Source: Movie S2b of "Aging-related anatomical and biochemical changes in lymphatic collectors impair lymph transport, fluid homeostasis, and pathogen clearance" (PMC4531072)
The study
The authors compare lymphatic collectors (the vessels that carry lymph to the lymph nodes) of adult and aged rats and mice, looking at their structure, proteins, contraction, permeability and handling of injected microbes.

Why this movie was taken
It is an intravital two-photon time-lapse of a collector in the leg of a 22-month-old (aged) C57BL/6J mouse; companion movies include a 4-month-old mouse. GFP-expressing Staphylococcus aureus (1 × 10^8 CFU) and the fluorescent tracer TRITC-dextran were injected together into the footpad just before surgery and imaging; fat covering the collectors was dissected away. GFP (green) reports bacteria; TRITC-dextran (red) is the lymph tracer. Overlap of red and green looks yellow. Second-harmonic signal from collagen could also be detected on this microscope; the movie has no colour key, so it is unsure whether the red bands are tracer or another signal. Single panel, one z plane through the vessel centre. Printed clock 0 to 34.45 s, 300 frames, about 0.115 s apart. Scale bar 10 µm.

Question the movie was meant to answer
What do the bacteria do in and around a collector of an aged mouse during the recording?

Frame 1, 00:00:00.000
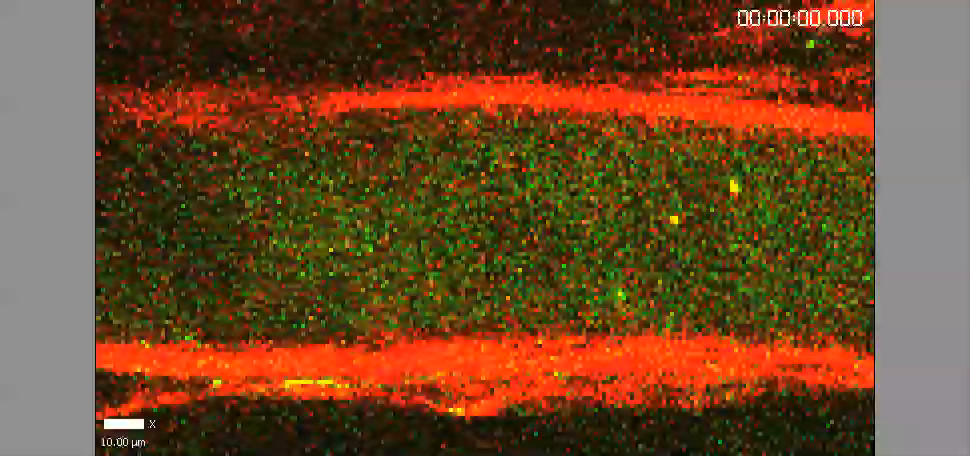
A lymphatic collector is a thin-walled muscular tube. Endothelium lines it, muscle cells wrap it, and a collagen-rich adventitia surrounds them. One-way valves, none evident in this segment, divide such vessels into pumping units; muscle contractions and outside compression push lymph toward the node. The lining is partly permeable, so a collector must keep most of its cargo, including microbes, inside while it transports them. The experiment loads lymph draining the footpad with GFP-expressing S. aureus and dextran, then asks whether this aged vessel carries the bacteria along, holds them at its wall or lets them out.

At the start the collector is open, with a lumen of roughly 55 µm between two strongly labelled bands. These bands probably mark the wall and adjacent matrix, through dextran held there or collagen second harmonic. The lumen has a diffuse GFP-channel haze above that of the outside tissue, perhaps unresolved bacteria or their debris, or background fluorescence. A few compact bright spots in the lumen are candidate bacteria or small clumps. GFP-channel signal also lies along the outer side of one wall, including a streak about 15 µm long, far longer than a single coccus: perhaps a row of bacteria, one smeared by movement during scanning, or autofluorescent matrix. One frame cannot show flow, adhesion or escape.

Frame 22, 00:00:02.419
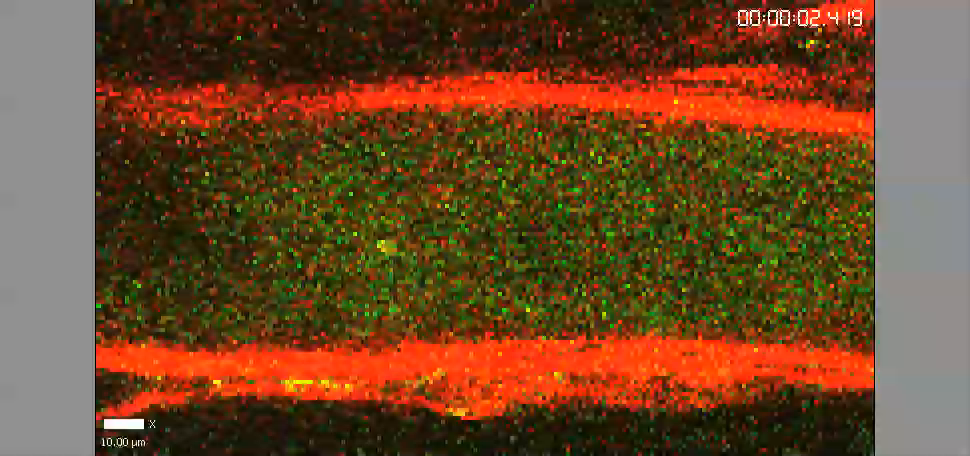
The bright particles inside the collector behave like cargo suspended in lymph. A mid-lumen particle, probably a bacterium or small clump, advances 37 and 40 µm in successive frames from 1.15 to 1.38 s, about 330 µm/s. Another, roughly 10 µm from the streaked wall, covers about 50 µm in the first 0.23 s, near 220 µm/s. Both run toward the end where the luminal haze is stronger. *S. aureus* has no flagella, so lymph probably carries them.

One faint GFP-channel spot behaves differently. It lies within about 2 µm of the streaked lining and keeps its place while cargo passes. It may be a bacterium held by endothelium, or a fluorescent wall structure.

Between about 1.6 and 1.75 s a brief jolt throws the tissue downstream. The lumen looks about a sixth narrower for one frame while the facing wall thickens, and its width is back by 1.84 s. The outer streak and lining spot first sit several micrometres downstream, then return together by about 2.4 s. A breathing-like movement that shifts the vessel through the focal plane fits better than contraction. No particle is seen crossing the wall.

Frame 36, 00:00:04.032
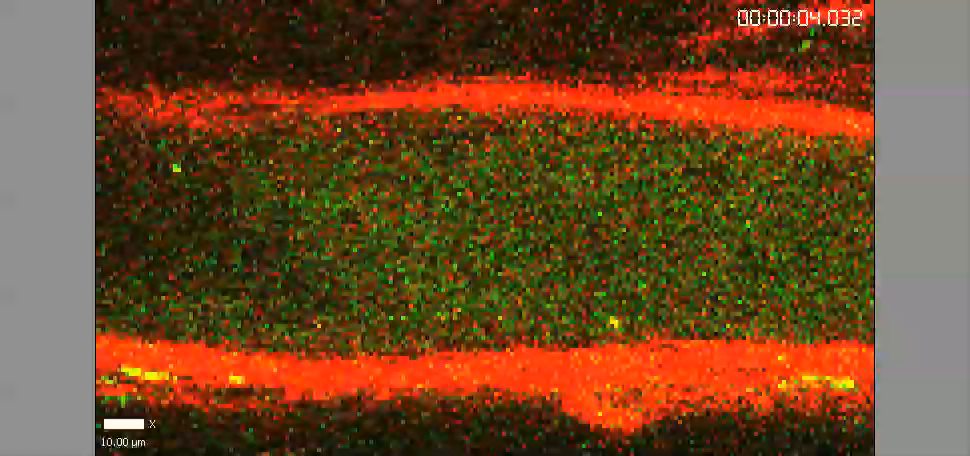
The collector keeps carrying particles, but they arrive unevenly: about four bright spots at 3.2 s, three in other places at 3.5 s and few at 3.8 s. The flow itself is steady. One particle about 13 µm from the facing lining can be followed from 3.11 to 3.57 s at roughly 230 µm/s, while a mid-lumen one runs near 370 µm/s. So the sparse arrivals suggest bacteria or small clumps sampled as lymph sweeps them through one thin plane. None of this moving cargo stops. The faint spot at the streaked lining is still where it was, so it is either a bacterium held there or part of the wall.

The streaked wall's outer matrix holds still until 3.8 s, then at 4.03 s its bulge lies some 35 µm downstream and its streaks change while the opposite wall barely moves. Tissue movement, probably striking partway through the scan, brought another part of the wall into view, so the two streaks now visible need not be newly arrived bacteria. This second jolt, about 2.4 s after the first, fits slow breathing under anaesthesia better than contraction, since the lumen does not narrow here. No particle visibly crosses the wall.

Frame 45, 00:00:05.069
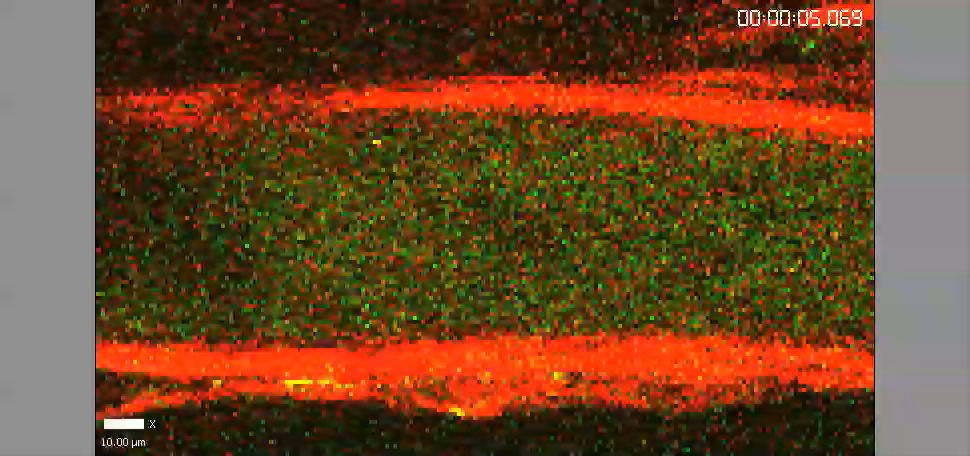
Lymph is carrying the bacterial cargo quickly through the lumen. One large bright particle, probably a bacterial clump, advances in nearly equal steps of about 35 µm between 4.6 and 4.8 s, roughly 300 µm/s. Another sighting pair at similar depth gives a similar speed. Both run toward the end with stronger luminal haze. A spot about 7 µm from the facing lining covers only about 25 µm in 0.23 s, near 105 µm/s, as expected if wall drag slows lymph, though that rests on one particle.

At 4.15 s the lumen looks about a fifth narrower and the facing wall thicker, but both are back by 4.26 s and the surrounding tissue also changes. That is too brief for a typical lymphatic contraction and fits the breathing jolt shifting the plane. Afterwards the outer-wall streak stays close to its old place while cargo passes, so its signal belongs to the tissue. No crossing is visible.

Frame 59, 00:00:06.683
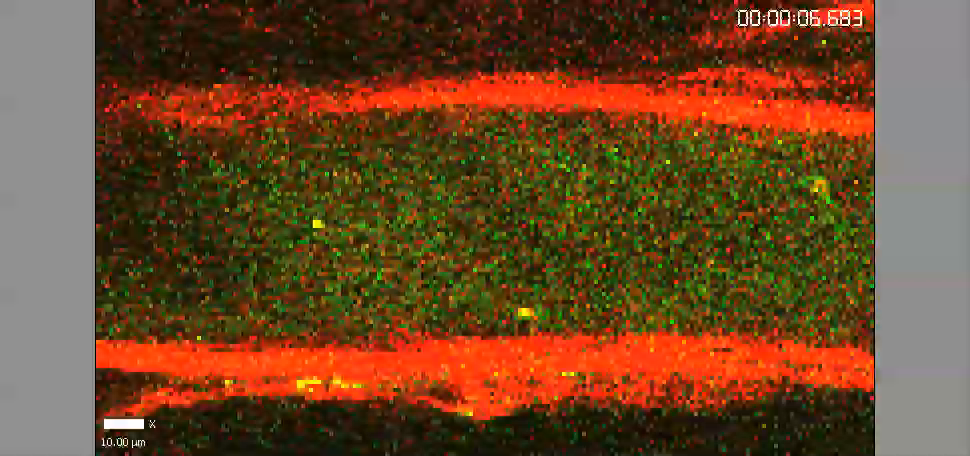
Lymph moves the bacterial cargo in layers, fast along the vessel's axis and slower beside the lining, which supports the wall-drag idea that previously rested on one particle. One particle, only about 5-6 µm from the lining opposite the streaked wall, can be followed from 5.07 to 6.11 s at a steady 115-120 µm/s. Two mid-lumen particles both advance about 78 µm between 5.65 and 5.88 s, near 340 µm/s. Particles beside the streaked wall also travel at very roughly 100-150 µm/s. Near-wall bacteria or clumps therefore slide past the endothelium without visibly sticking, in one direction and with no contraction evident.

Around 6.1-6.5 s the outer-wall streaks shift several micrometres along the vessel, and a bright spot outside the opposite wall, fixed until then, shifts the same way. Both therefore belong to the tissue, as trapped bacteria or autofluorescence. This third jolt, about 2.2 s after the last, strengthens the breathing explanation. No crossing is visible.

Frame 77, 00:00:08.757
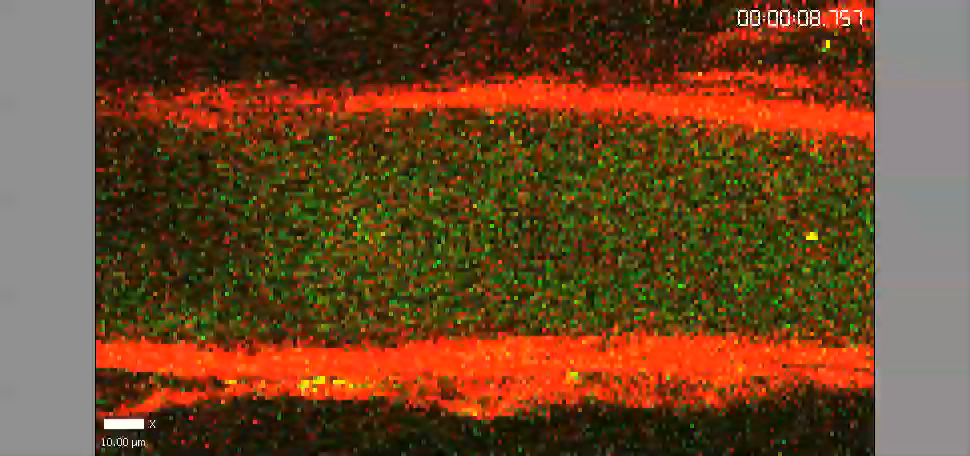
Lymph flow continues to carry bacteria or clumps past the endothelium, even close to the streaked wall. One particle about 5-6 µm from that lining can be followed from 6.68 to 7.37 s, covering two steps of roughly 34 and 38 µm, or about 105 µm/s. It neither slows nor turns into the wall, so the slow layer now has a clear example on this side too. Mid-lumen spots are fleeting, and none lodges.

At 8.41 s the facing wall appears much thicker and closer, but by 8.76 s the earlier profile is back. The streaked wall moves outward locally instead of inward, favouring displacement or an oblique optical cut over muscle constriction. Arriving about 2.2 s after the last jolt, it again fits breathing.

Between jolts, the outer streak and the spot beyond the facing wall drift together about 3-4 µm against the flow; both reset afterward. This probably reflects tissue recoil, supporting tissue-bound signal, whose bacterial identity remains uncertain. No crossing is visible.

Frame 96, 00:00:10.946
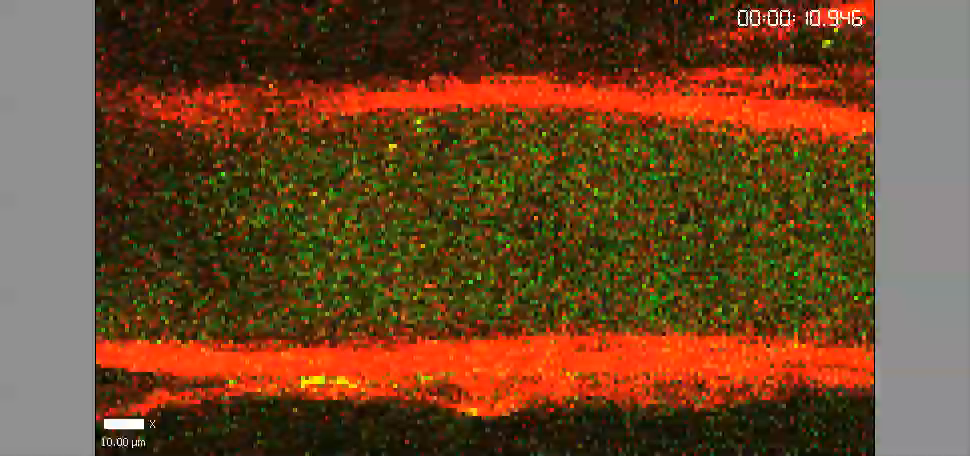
Lymph carries another particle, probably a bacterial clump, past the endothelium of the streaked wall without capture. From 9.10 to 9.91 s it covers about 113 µm, at 130-150 µm/s, staying some 7-8 µm from the lining. It runs slightly faster than the earlier particle at 5-6 µm, as expected if flow speeds up away from the wall. At 10.95 s, two small spots lie about 3 and 8 µm from the facing lining, but single sightings cannot show adhesion.

The facing wall again appears thick and closer at 10.60 s, then recovers by 10.95 s, about 2.2 s after the previous episode. The tissue-bound signals repeat their slow upstream drift and reset, strengthening the breathing explanation over contraction.

The luminal haze stays weaker upstream although flow should refill this segment within about 1-2 s, and that weak region widens only during the jolt. Its gradient therefore probably reflects vessel geometry or optical depth, not a passing bacterial cloud. No particle visibly crosses the wall.

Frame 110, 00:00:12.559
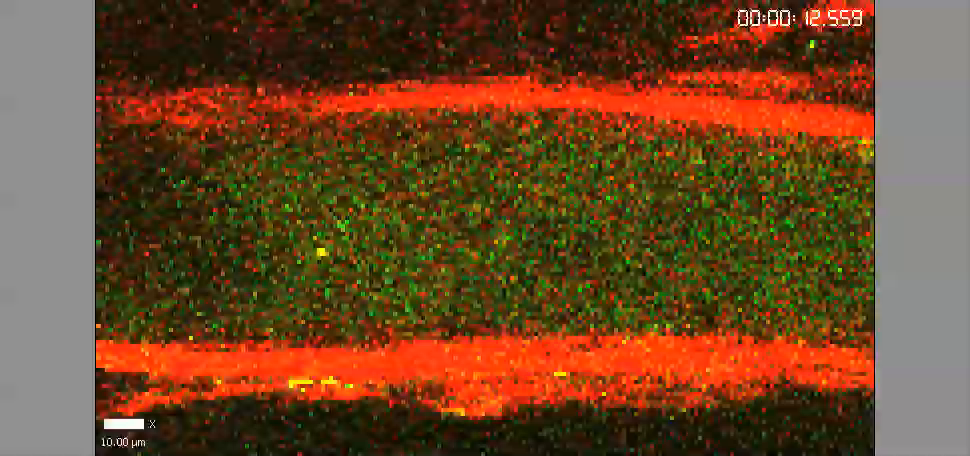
Lymph carries both particles seen near the facing lining at 10.95 s downstream, so neither was adherent. The closer one, a bacterium or clump about 3 µm from the lining, can be followed to 12.56 s: it covers some 112 µm at a steady 70 µm/s, following the curve of the wall. Its neighbour, about 8 µm out, moves at roughly 160 µm/s until 11.52 s, assuming the matched sightings are one particle.

With about 340 µm/s measured earlier in mid-lumen, these speeds fit a laminar, roughly parabolic profile across a 55 µm vessel. Wall drag therefore explains the near-wall slowness without binding: the particle never pauses, and its speed is about what lymph should have at that depth, whereas bacteria tethered to endothelium would lag.

Lumen width holds steady, so flow continues without local contraction, probably driven from elsewhere. The outer streak and external spot repeat their 3-4 µm upstream drift. No particle visibly crosses the wall.

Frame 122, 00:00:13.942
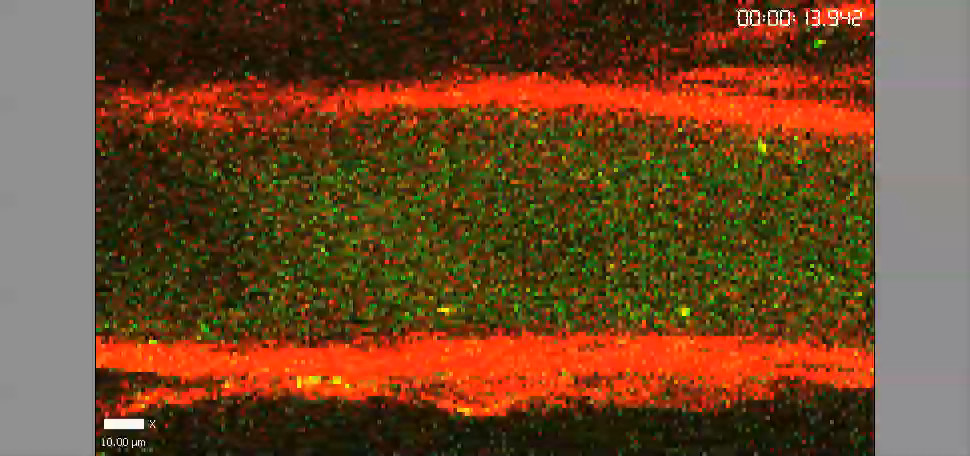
Lymph carries bacteria or small clumps through the breathing jolt, and the lymph column seems to ride with the displaced vessel, which is further evidence against contraction. At 13.25 s the facing wall again looks thick and close, then its profile recovers by 13.48 s. Two slow-layer particles, seen before and after, cover about 90-100 µm from 13.02 to 13.94 s. One is about 4 µm from the facing lining, the other 5-6 µm from the streaked side; they average roughly 100 and 110 µm/s. Within that time they run ahead while the tissue is downstream, then the streaked-side one lags and the other seems to slip back about 5 µm as the tissue recoils, before both resume. That matches a moving vessel rather than a stop in flow. A mid-lumen particle covers about 76 µm by 12.79 s, or 330 µm/s, so the layered flow persists, and none of the tracked cargo adheres.

The outer streak, the external spot and a small GFP-channel spot in the streaked wall all sit about 6 µm downstream after the jolt, then begin drifting back. The small spot is therefore tissue-bound too, not a bacterium caught crossing, though whether it is bacterial remains unknown. No particle visibly leaves the lumen.

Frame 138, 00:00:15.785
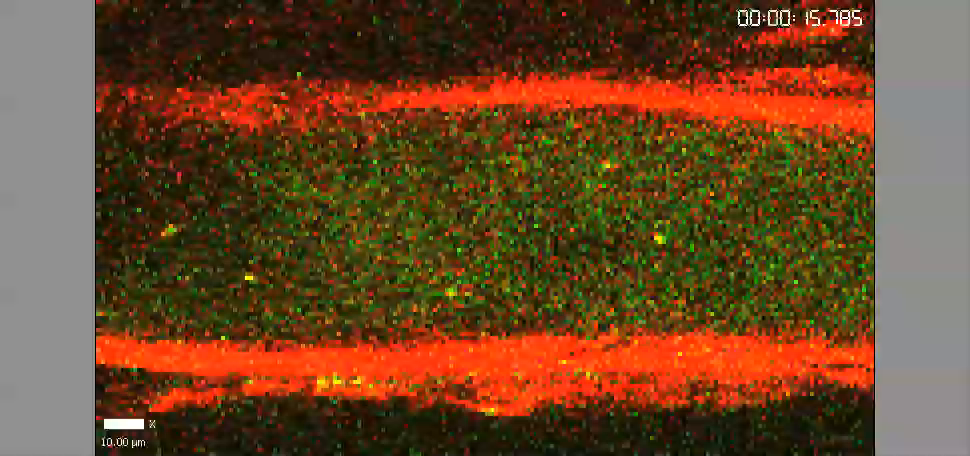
Lymph flow is shearing the bacterial cargo apart layer by layer, which is direct evidence for the laminar profile inferred earlier. At 15.20 s two bright particles, probably bacteria or clumps, lie about 7 µm apart along the vessel. By 15.44 s they are about 27 µm apart: the one some 15 µm from the facing lining moved at roughly 240 µm/s, the one at 21 µm near 325. On the streaked side, particles about 6 and 12 µm from the lining run at some 140-150 and 225 µm/s. A 55 µm tube with a 340 µm/s axis would give roughly similar speeds, so no adhesion need be invoked. With water-like viscosity, wall shear would be only about 0.25 dyn/cm², so the cargo passes without sticking even under gentle flow.

At 15.67 s the facing wall looks thick and the lumen about a fifth narrower, but the width is back one frame later, at 15.79 s. The outer streak, after drifting 2-3 µm upstream, then sits about 7 µm downstream. Such a brief, one-sided change again fits a breathing-like shift of the vessel, not a squeeze that pumps lymph. No crossing is visible.

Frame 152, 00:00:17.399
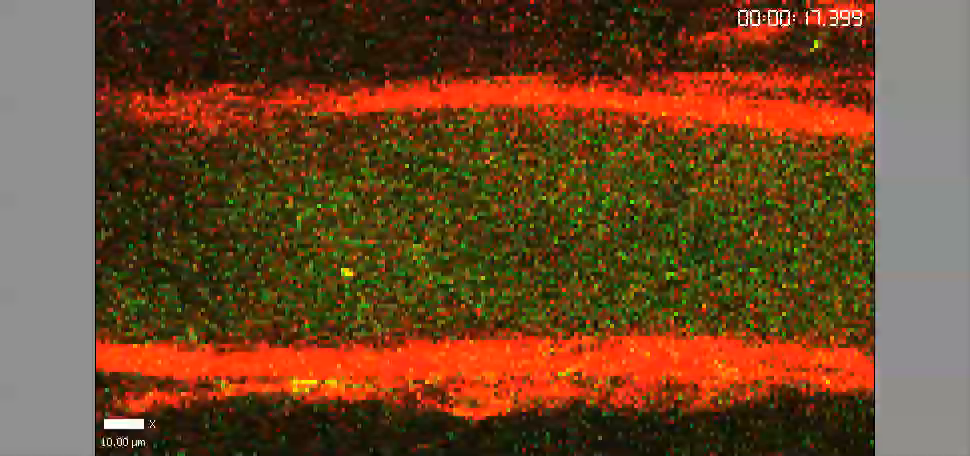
Lymph keeps sweeping bacteria or clumps through the collector, but the cargo thins to a few particles while the tissue settles after its breathing-like jolt. Two matches carry the layered flow on: one about 11 µm from the facing lining and another about 11 µm from the streaked side each cover some 46-48 µm by 16.02 s, near 200 µm/s. At 16.59 s, of two spots near the streaked lining, the brighter one about 5 µm out has just entered and is gone afterwards. The fainter one, within 2 µm of the lining, is still there at 16.71 s: it is the fixed spot seen since early in the movie, moving only with the tissue. Another particle, 15-17 µm out, moves about 50 µm between 17.17 and 17.40 s, so flow persists across the sparse spell.

The outer streak slips about 6 µm upstream, roughly half by 16.02 s and then more slowly, with the wall bulge following. This decelerating return suggests viscoelastic recoil. The external spot drifts upstream too, as tissue-bound signal should. The lumen stays wide, and no particle visibly crosses the wall.

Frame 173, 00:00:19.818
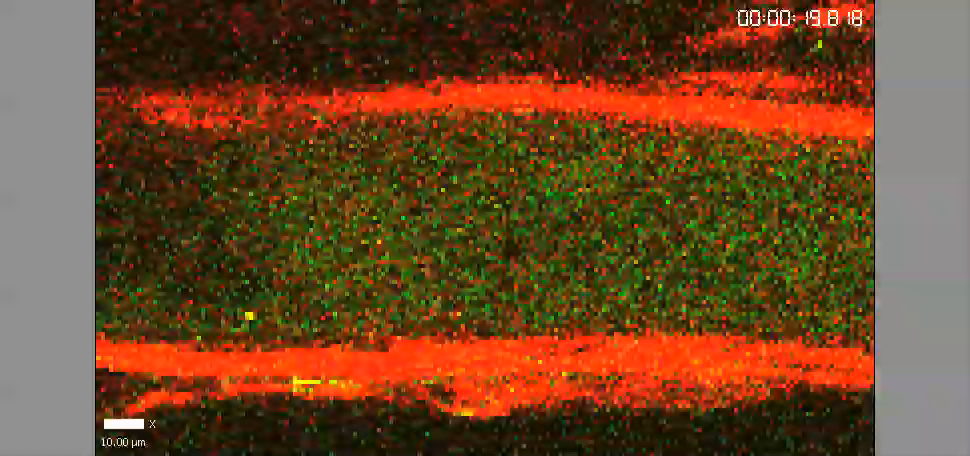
Lymph keeps shearing its bacterial cargo apart in laminar flow, past a faint spot that stays at the streaked lining. Two bright particles about 16 µm apart along the vessel at 18.67 s are nearly 40 µm apart by 19.01 s. The one near the axis moves at roughly 345 µm/s, the one 18-20 µm from the facing lining at about 280, so axial flow is much the same as 13 s earlier.

The small spot, within about 2 µm of the streaked lining, occupies the same place at 19.01, 19.36 and 19.71 s, when free cargo should move some 15 µm or more per step. It was already there in the first seconds, so it is not noise and was not captured during this interval. It could be a bacterium held by endothelium since before recording, or a wall-bound fluorescent structure.

At 18.21 s another breathing-like jolt makes the facing wall look thick. The external spot jumps about 6 µm downstream, then returns at a slowing rate, again fitting viscoelastic recoil. No particle visibly crosses the wall.

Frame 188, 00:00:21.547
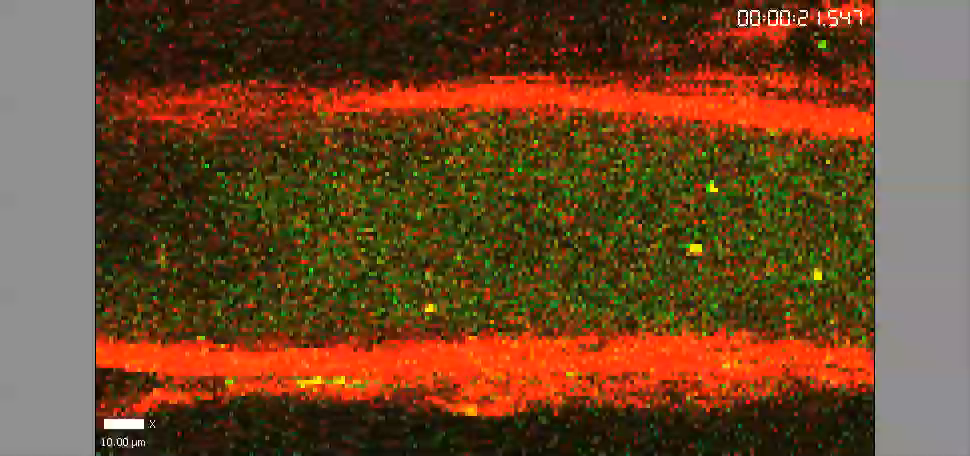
Lymph keeps carrying bacteria or clumps in a laminar stream, while the spot at the streaked lining moves only as the wall moves. It lies some 5-6 µm downstream just after the jolt and is near its earlier position again by 20.97, 21.20 and 21.55 s, creeping upstream with the recoiling outer streak and external spot. It may be a bacterium held by endothelium, but a fluorescent wall structure would behave the same.

Free cargo behaves differently. A particle 7-9 µm from that lining travels about 126 µm from 19.82 to 20.74 s, averaging 137 µm/s. It seems to surge and then lag around 20.40 s, when the outer wall abruptly changes profile. Breathing probably displaced vessel and lymph together: the lumen looks about a fifth narrower at 20.51 s, for one frame only, so no muscle contraction is evident.

A mid-lumen track still gives about 335-345 µm/s. Other likely pairs, 16-17 µm from either lining, run near 280-295, as the parabolic profile predicts. No particle visibly crosses the wall.

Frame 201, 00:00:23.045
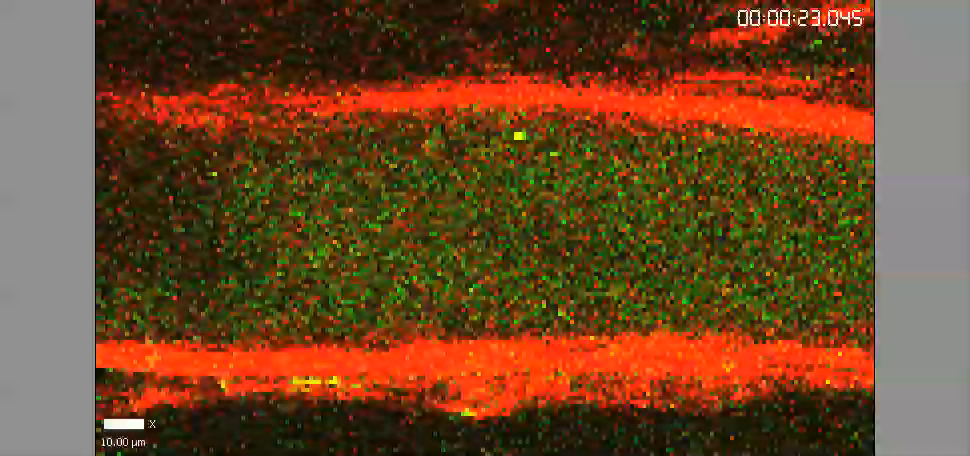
Lymph keeps bacteria or clumps moving past the endothelium, then the mid-lumen empties of bright cargo while one slow-layer particle travels on. That particle, some 6-8 µm from the facing lining, covers about 64 µm from 22.35 to 23.05 s. It follows the wall's curve and speeds up slightly, from about 85 to 100 µm/s, so it is not being caught. It is rather slow for that depth, perhaps because the diffuse lining there hides the true gap, or because it travels off the central plane.

On the streaked side, a particle 7-9 µm from the lining holds about 140 µm/s until 22.01 s, and a near-axis match still gives roughly 350, so the laminar stream is unchanged.

The fixed spot at the streaked lining is present at 22.35 s and again at 22.70 and 22.81 s in the same place, dimming in some frames as expected for so faint a signal. Nothing shows it detaching. The outer streak and external spot drift only about 1 µm upstream, without a reset, so the next breathing-like jolt is probably still due. No particle visibly crosses the wall.

